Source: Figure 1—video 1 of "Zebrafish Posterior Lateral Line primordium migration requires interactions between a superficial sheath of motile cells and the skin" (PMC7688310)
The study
The posterior lateral line primordium is a group of about 100–150 cells that migrates caudally along the zebrafish embryo, between the somites and the overlying skin. Its trailing cells form epithelial rosettes (protoneuromasts). The authors image the shape and behaviour of individual primordium cells and test how Fgf signalling and the surrounding tissue affect migration.

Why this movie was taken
It is part of the basic description of single-cell shape in otherwise untreated, living, anaesthetised embryos. Cells from a Tg(cldnb:lyn-egfp) donor (membrane EGFP, green) were transplanted into a Tg(cldnb:lyn-mscarlet) host (membrane mScarlet), so only some cells are green. The paper gives the host colour as magenta; in these frames it looks grey to magenta. The cldnb promoter also labels the periderm (outer skin layer). Single panel; Z-projection of processed Airyscan confocal images, top view. Printed clock 0 to 59 min, probably about 1 min per distinct frame (interval not stated). Scale bar 10 µm.

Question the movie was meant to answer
What shapes do the individual green cells have, and how, if at all, do their outlines and positions change over time?

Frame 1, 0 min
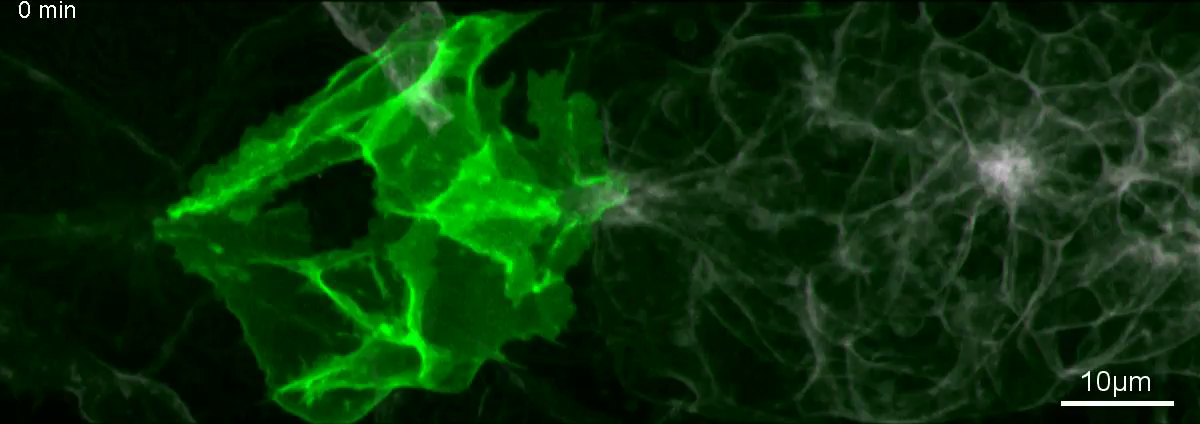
The posterior lateral line primordium is a cohesive cell group that crawls tailward in the narrow space between somites and skin. From other work, Cxcl12 chemokine guides it, and Fgf signalling from leading cells helps those behind become epithelial, constrict their apices and form rosettes (PMC13405218). Because every primordium cell expresses cldnb, protrusions normally vanish among neighbours' membranes; transplanting lyn-EGFP cells into an lyn-mScarlet host exposes individual outlines. The movie asks where cells extend protrusions and whether these are dynamic, as expected if followers help with crawling rather than being towed.

Here the EGFP cells form a patch tapering to a point. They are not compact columns: thin, dim sheets with scalloped margins spread from brighter cell bodies and folded or contacting membranes, resembling lamellipodia. Some spread beside the host cells, so broad protrusions are not confined to the tapered tip. Host membranes converge on a bright focus deeper in the group, probably a rosette's constricted apices. A weaker focus lies where donor and host membranes meet, about 34 µm away, and may be another rosette centre. A very faint host strand also continues beyond the tapered tip, so the clone need not sit at an end of the primordium. One frame cannot establish direction or motility. The projection also merges depths, so whether the sheets face skin or somite is unresolved.

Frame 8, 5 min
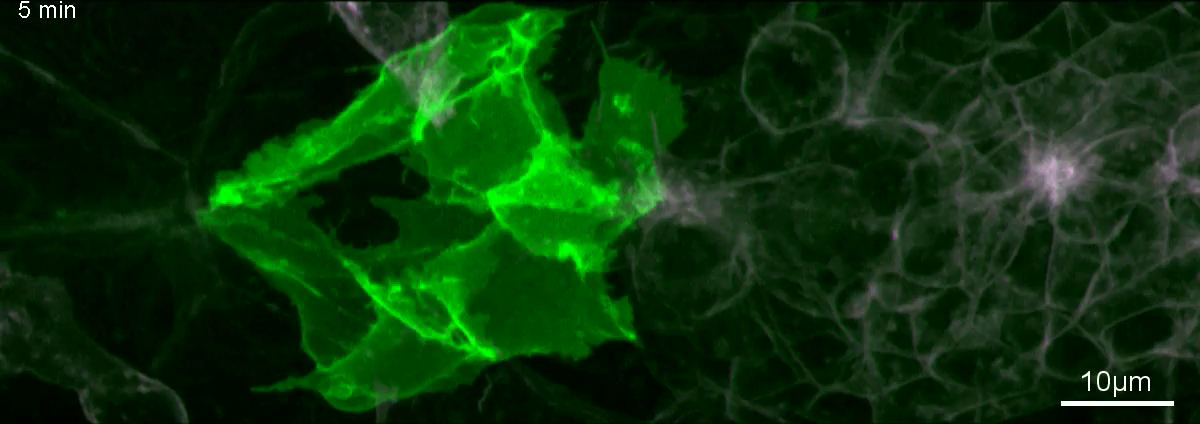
The primordium is crawling toward its host-rich side, so the tapered donor tip is the rear of the clone. The tip and the bright host rosette move about 3 and 4 µm that way in 5 min, while nearby host-labelled membranes, probably periderm, hardly shift, which argues against drift. The weaker donor–host focus, also advancing about 4 µm, is therefore behind the brighter one and probably not the younger rosette. A faint host strand lies behind the tip, so host cells may follow the clone.

The donor cells are also remodelling their sheets. Beside the donor–host boundary, a notched lamella fills out into a broad sheet whose front gains about 7 µm, outrunning the group, with thin spikes at its margin. Another sheet draws out a forward corner, while a curled side arm shrinks to a narrow strip. Such extension and withdrawal within minutes probably reflects actin turnover. These cells look active rather than passively towed, though the movie does not show whether their sheets generate traction.

Two host cells have rounded outlines by 5 min, one about 9 µm across near a small host focus, the other beside the donor–host focus. They may be entering mitosis, but no chromatin is labelled.

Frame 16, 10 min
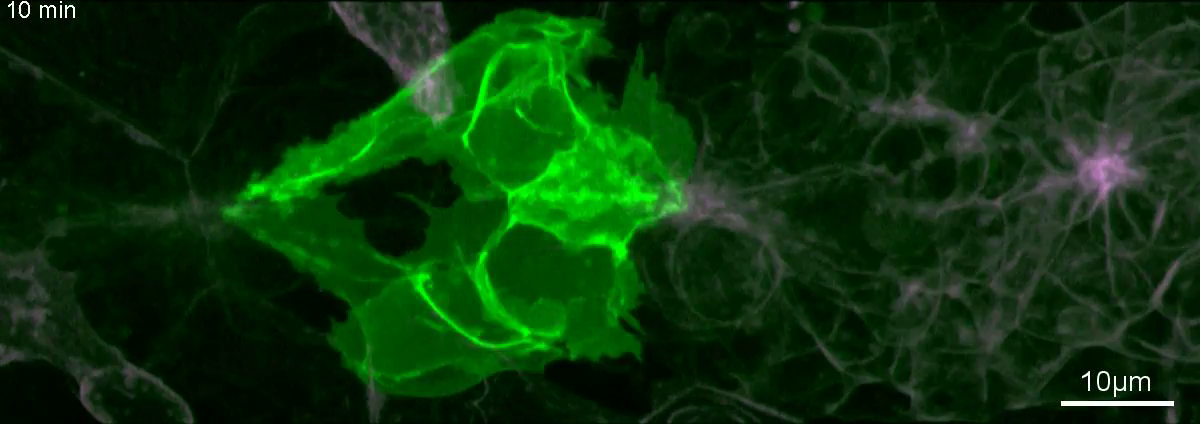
The primordium keeps crawling, but the donor clone moves more slowly than the rosette ahead: that rosette advances about 4 µm while the donor–host focus and the clone's rear tip each gain only about 2 µm. The clone itself keeps its length, so the extra spacing opens ahead of it, between the two foci. Uneven speed along the group would explain this.

The sheets cycle rather than simply advance. The broad lamella beside the donor–host boundary collapses by 7 min into a curved band edged with spikes, then refills as a jagged sheet by 9–10 min with almost no net gain. A flanking cell pulls in its pointed rear corner by about 6–7 µm, fastest in the first two minutes, and its margin rounds out. Where several donor cells meet, a small gap opens by 7 min and closes by 10, so neighbours appear to renegotiate their spread area. Alternating actin-driven extension and retraction would fit, though neither actin nor force is labelled.

Host cells appear to divide while the group moves. The round cell near the small host focus is a single ring until 8 min, but at 9 partitions cross it and adjoining outlines take its place, probably cytokinesis. The host cell beside the donor–host focus is a full ring about 10 µm across by 10 min.

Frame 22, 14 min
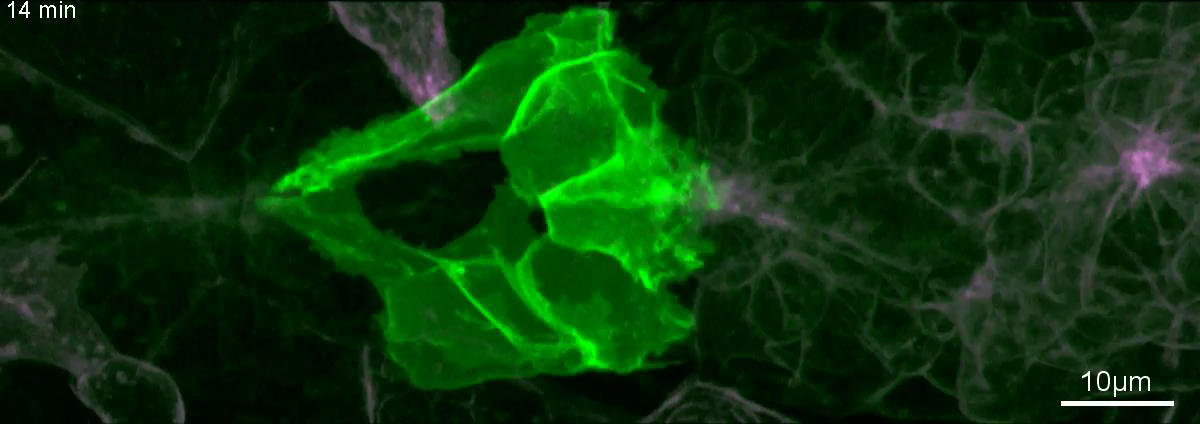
The primordium moves on at an even pace: the rear tip of the clone, the donor–host focus and the leading rosette each advance about 3–3.5 µm in 4 min, so the clone roughly doubles its earlier speed and holds its spacing. Dim host membrane behind the tip moves the same way by about 3 µm, so the tip is probably not the end of the primordium: host cells seem to follow it, and donor and host membranes may meet there.

Forward sheets are again out of step between neighbours. One flanking donor cell's jagged lamella beside the host cells withdraws to a narrow fringe by 12 min, then re-extends only modestly, while the opposite flank's front gains about 4 µm and its rear margin follows. Individual cells therefore cycle protrusions while the group keeps moving.

The round host cell beside the donor–host focus divides, to judge by its outline: the ring tilts at 11 min, is cut by curved membranes at 12, and two adjoining lobes stand in its place at 13–14.

Between the donor cells, backward-reaching sheet margins retreat, and the ragged opening enlarges into a smooth oval. A small gap also reopens at the junction by 13 min. The opening bounds donor membrane only; unlabelled or host cells may occupy it.

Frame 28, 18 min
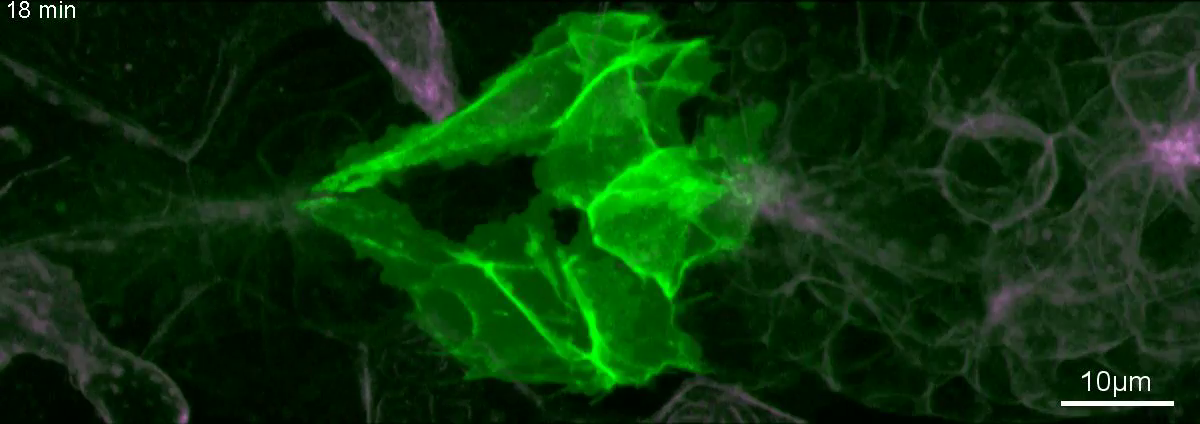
The primordium continues tailward as one unit: the rosette, the donor–host focus and the rear tip of the clone each advance about 3–3.5 µm, and the host membrane just behind that tip about 4 µm, mostly after 16 min. Thin host strands now fan out behind the tip, so donor cells converge there on following host cells, probably at a shared junction, rather than ending in a free tail.

The central donor cell switches state. Its ruffled, jagged front draws into a smoother, brightly outlined polygon by 17–18 min while its rear corner moves forward about 4 µm, so the cell is shortening behind its front, perhaps by contraction. Meanwhile, one flanking neighbour pushes its forward sheet ahead by about 5 µm, whereas the opposite flank gains little in front as its rear margin follows. Protrusion phases remain unsynchronised.

The small junctional gap widens to about 4 µm by 16 min, then partly closes, and scalloped sheets spread back into the large opening, so its smooth oval shape was transient. Deeper in the group, another host cell, about 10 µm across and capped by a bright patch of membrane, completes a round ring by 16–18 min. After the earlier apparent divisions it is probably preparing to divide, but no chromatin is labelled.

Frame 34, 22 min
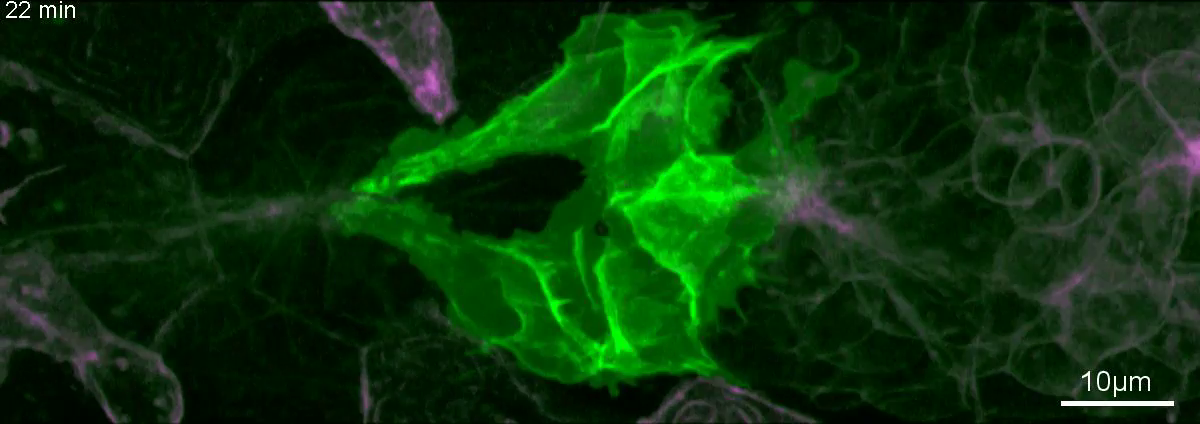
The primordium keeps migrating tailward as one unit: the trailing tip and donor–host focus each advance about 3–4 µm.

The donor cell shape switches again, so the central cell's smooth polygon was a phase rather than an end state. As its rear corner is drawn forward, thin jagged sheets spread from its front and side by 20 min and persist at 22, probably as actin-driven protrusion resumes. Beside the focus, a donor lamella shoots about 6 µm forward among the host cells by 20 min, then stalls and narrows to a stalk with a curled tip. The small junctional gap is largely sealed by neighbouring sheets by 20 min, leaving only a pinhole at 22.

The rounded host cell stays a single ring until about 20 min, distorts at 21, and two adjoining rounded outlines occupy its place at 22. This strengthens the division guess and suggests cytokinesis, although overlapping cells in the projection could look similar.

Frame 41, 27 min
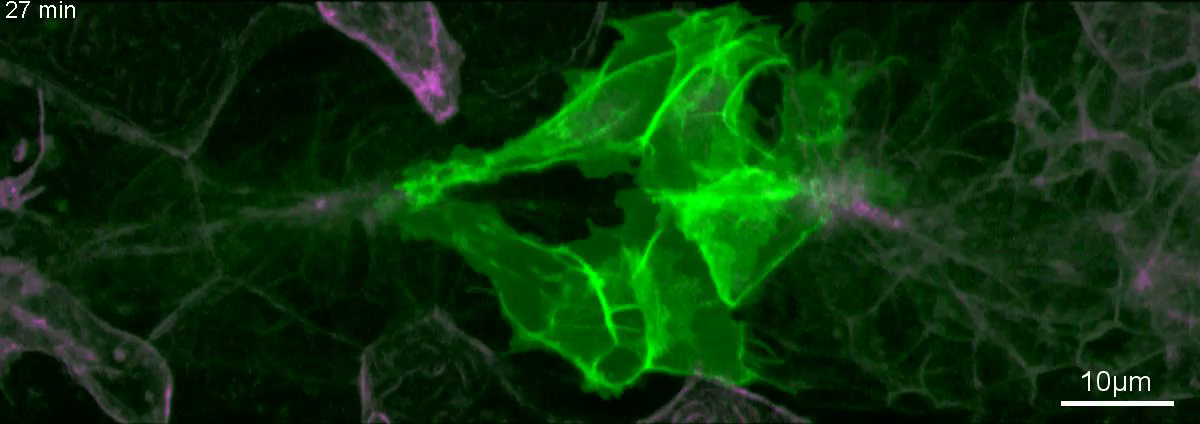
The primordium keeps crawling tailward as a connected group: the rear tip of the clone gains about 5 µm, the donor–host focus about 3–4 µm, and a compact bright spot of host membrane 6 µm behind the tip about 4 µm. Strands radiate from that spot, so it may be a rosette centre of the host cells that follow.

The central donor cell returns to a contracted-looking state. Its ragged front persists through 26 min, then by 27 the cell is a bright triangle with a straight leading edge. This resembles its 17–18 min polygon, so the cell can go through this state more than once, perhaps as actin growth alternates with contraction. Neighbours differ: the lamella beside the focus re-broadens from its stalk into a spiked sheet without advancing much, while the junctional pinhole closes by 23 min. Scalloped sheets reach back into the large opening even as the cells move forward, so protrusion is not only forward-directed.

The paired host outlines persist side by side at 23–25 min, both touching the bright membrane cap that lay on the single round cell, then narrow and blend into branching membranes by 27. A ring that becomes a lasting pair fits division, with the daughters rejoining the epithelium, though chromatin is unlabelled.

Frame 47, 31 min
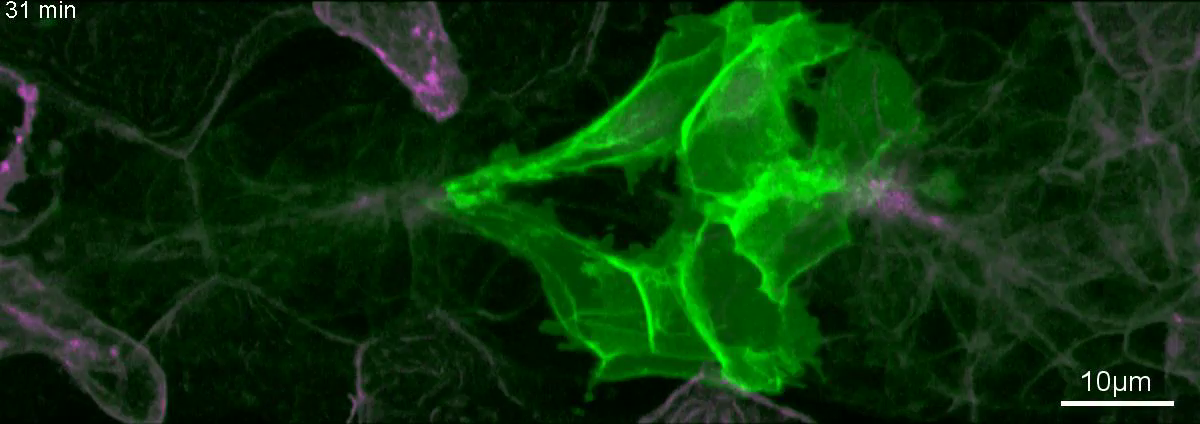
The primordium keeps migrating tailward as one unit, its trailing donor tip, the host focus 7 µm behind it and the donor–host focus ahead all advancing about 4 µm or slightly more, while the donor cells again remodel out of step.

The donor cell beside the central one pushes its forward sheet about 6 µm ahead, mostly between 28 and 30 min, and its rear border resolves into a smooth bright arc. Opposite, another donor cell thickens and rounds its rear edge. Protruding in front while tightening behind suggests front–rear polarity, perhaps with actomyosin contraction at the rear, although stacked membrane could also brighten an edge. The spiked lamella beside the focus spreads into a broad, rounded fan among host cells, so its earlier stalk was a pause.

The central cell loses its straight front after 28 min and regains only small ragged margins, so its compact triangle was brief. Retreating sheets smooth the large opening into an oval by 29 min, then fresh spikes roughen it by 31, so this state also recurs.

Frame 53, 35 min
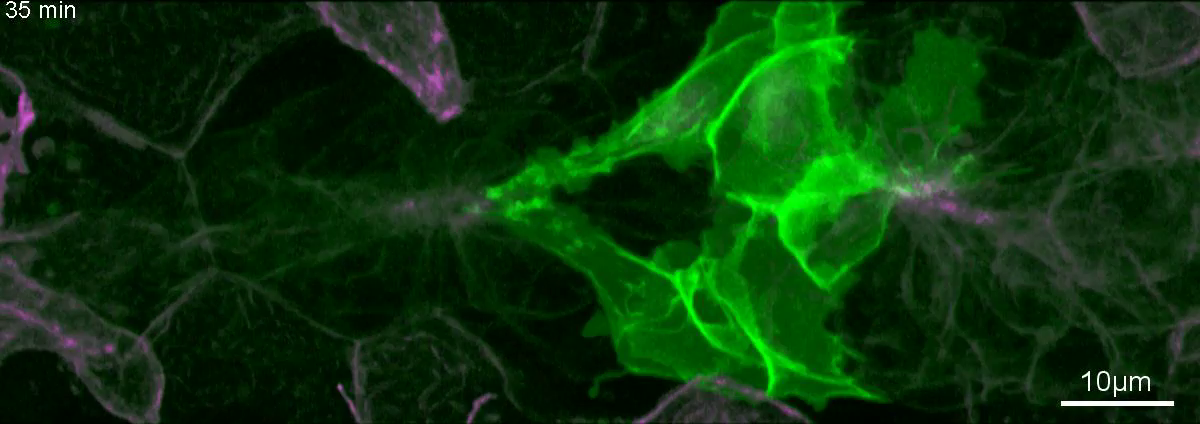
The primordium keeps crawling tailward, with the clone's rear tip advancing about 4 µm and the donor–host focus about 3 µm, while its cells move protrusive area forward by clearing it behind.

The fan among the host cells gains about 5–6 µm in front, briefly sending out a narrow arm at 34 min, as its base withdraws. By 35 it looks like an isolated sheet, but fine processes radiate from the focus beside it, so a link too thin or dim to resolve probably joins it to a cell there. The flanking donor draws its front into a point about 6 µm ahead, mostly after 33 min.

The central cell's ragged margin becomes a smooth, bright polygon by 33 min and stays so. Similar states at 17–18 and 27 min support recurrence, at irregular spacing.

One trailing process becomes scalloped by 34–35 min, perhaps as slack membrane or small blebs during rear retraction.

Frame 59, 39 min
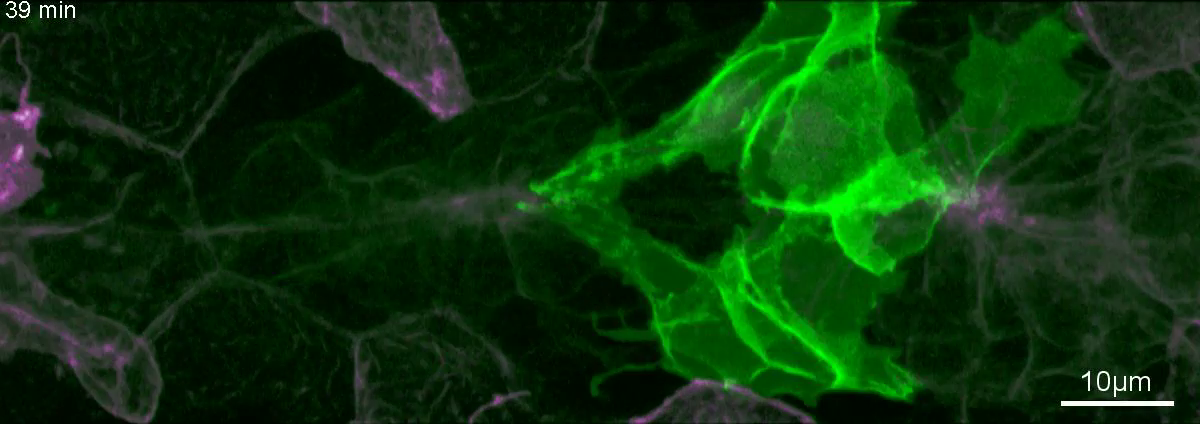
The primordium keeps crawling tailward: the donor–host focus advances about 5 µm and the trailing tip about 3–4 µm. The interval also clarifies two earlier structures.

The fan among the host cells gains about 9 µm in front, roughly half of it in the first minute, then roughens into lobes. From 38 min its base tapers toward the focus, and by 39 a broad neck joins it to the bright donor membrane there. This supports my guess that it was never a free fragment, but a lamella reaching well beyond its cell, though overlap in the projection could mimic the join.

At the rear of the opposite flanking donor, the margin moves forward about 3–4 µm while thin process tips stay almost in place. These resemble retraction fibres, drawn out where membrane still adheres, which fits delayed rear release.

The central cell loses its sharp side corner, rounding into a crescent by 39 min, while the donor beside it bulges a domed sheet about 6 µm forward.

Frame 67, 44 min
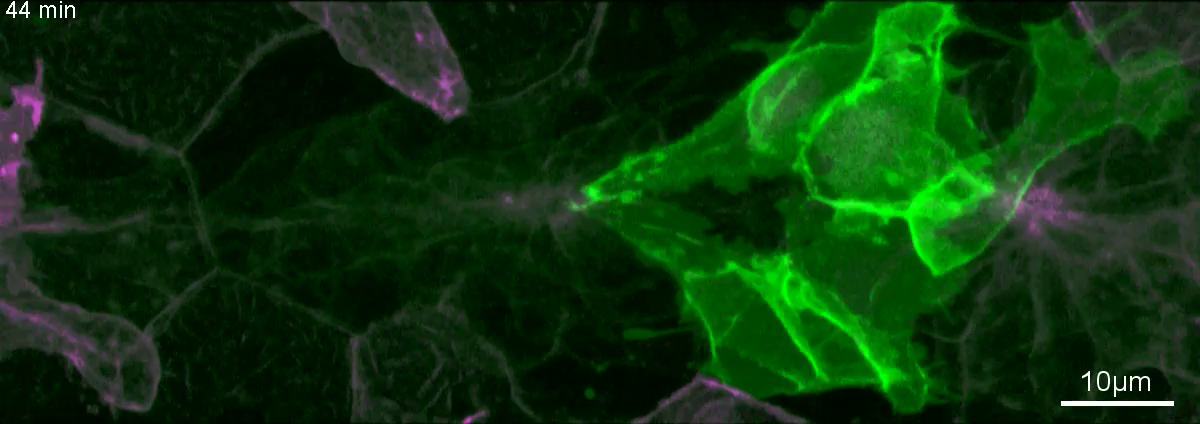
The primordium keeps crawling tailward with its rear coupled, the donor–host focus and trailing tip each advancing about 4–5 µm, and the rear borders of its followers tighten as their sheets move on.

The fan among the host cells gains about 9 µm in front while its base withdraws, leaving a narrow concave waist and a persistent bright link to the focus. This strengthens the case that it is an attached lamella, tethered there while its front explores ahead. Beside the central cell, a donor's rear border stays incomplete at 41–42 min, backed by a thin sheet, then draws into a continuous bright arc by 44; contraction is plausible, but myosin is unlabelled. The central cell regains its angular polygon by 43 min, so that state recurs again.

At the opposite flank, the thin rear processes mostly disappear by 41–42 min, leaving a dim strip and a small spot behind the advancing margin. This fits retraction fibres that withdraw or break, perhaps shedding membrane.

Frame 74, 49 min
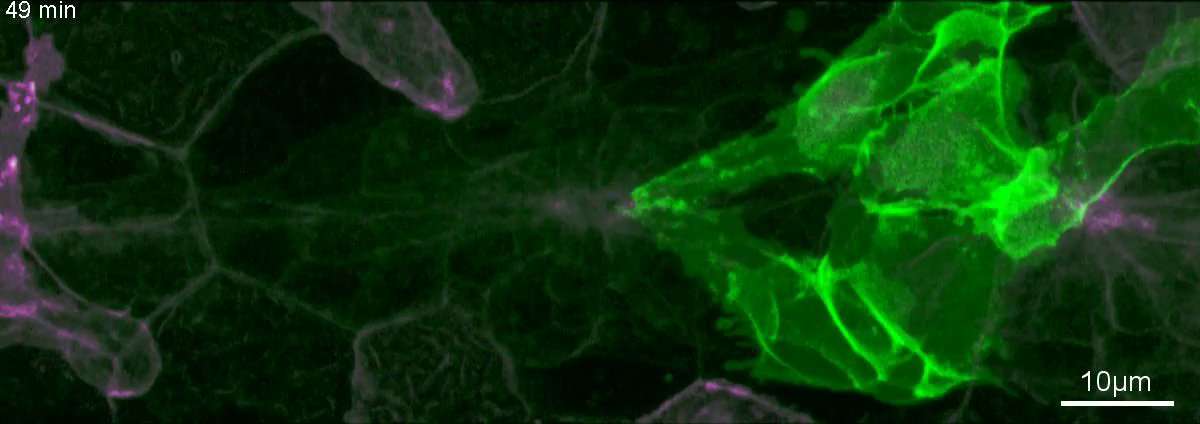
The primordium keeps crawling tailward, the donor–host focus advancing about 5–6 µm and the clone's rear tip about 4–5 µm, while the donor cells' rear borders prove as changeable as their fronts.

The donor beside the central cell largely keeps its bright rear arc until 48 min, but by 49 the arc has broken into jagged pieces. Small gaps open between this donor and its flanking neighbour, crossed by thin threads, probably membrane drawn out where they still adhere. The arc was therefore a passing state rather than settled front–rear polarity. At the opposite flank, the angular rear margin turns scalloped by 48–49 min as it moves forward, perhaps through small retractions or renewed protrusion.

The lamella among the host cells reaches out of view by 47 min, so its front can no longer be measured, but its membrane link to the focus persists, again supporting attachment. The central cell, still compact beside the focus, loses its clean polygon and becomes ragged by 49.

Behind the donor tip, dim outlines of host cells are now resolved, confirming that the primordium extends past the clone. One of these cells rounds up to about 10 µm by 46–49 min and may be entering mitosis.

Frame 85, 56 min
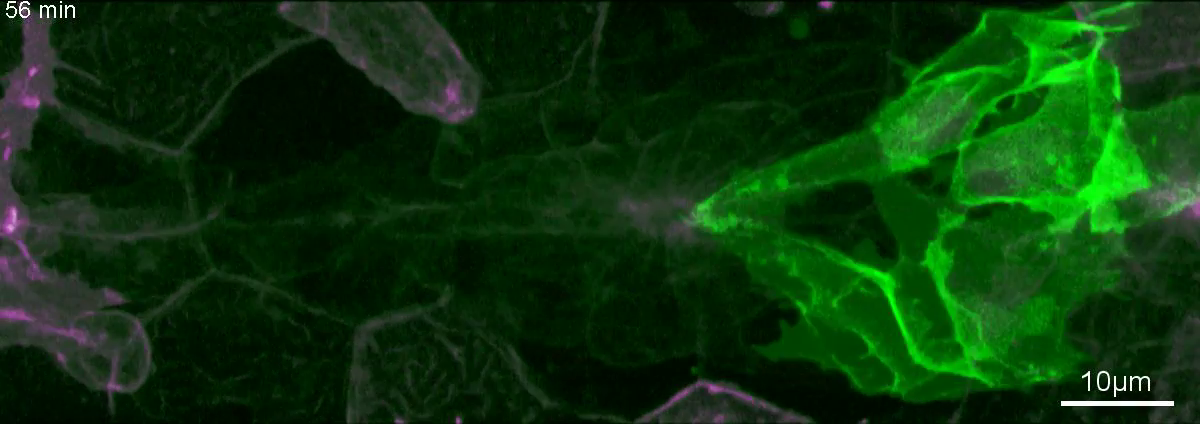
The primordium keeps crawling tailward as a coupled group, the trailing tip of the clone advancing about 5–6 µm in 7 min and the donor–host focus about 6 µm by 54 min, when it nears the limit of view, while contacts between followers loosen unevenly.

The donor beside the central cell rebuilds its broken rear border: a continuous edge returns by 52 min, then smooths from an angular corner into an arc that moves forward about 4 µm by 56. Rear tightening therefore recurs. Its front differs, sending out a finger about 4 µm long at 51 min that shortens within a minute. The gaps along its flanking neighbour lengthen into a row crossed by fine threads, so membranes probably peel apart while scattered adhesions hold.

At the opposite flank, a forward sheet gains about 6 µm by 52 min, then slows, whereas a jagged rear sheet stays nearly in place after 53 min as the group moves on, suggesting lingering attachment or renewed rearward spreading. The central cell stays compact but becomes star-shaped, its corners perhaps pulled by neighbours.

The rounded host cell behind the donor tip probably divides: its ring stays whole to 51 min, indents at 52, and becomes two adjoining rounded outlines by 53–54 that persist at 56.

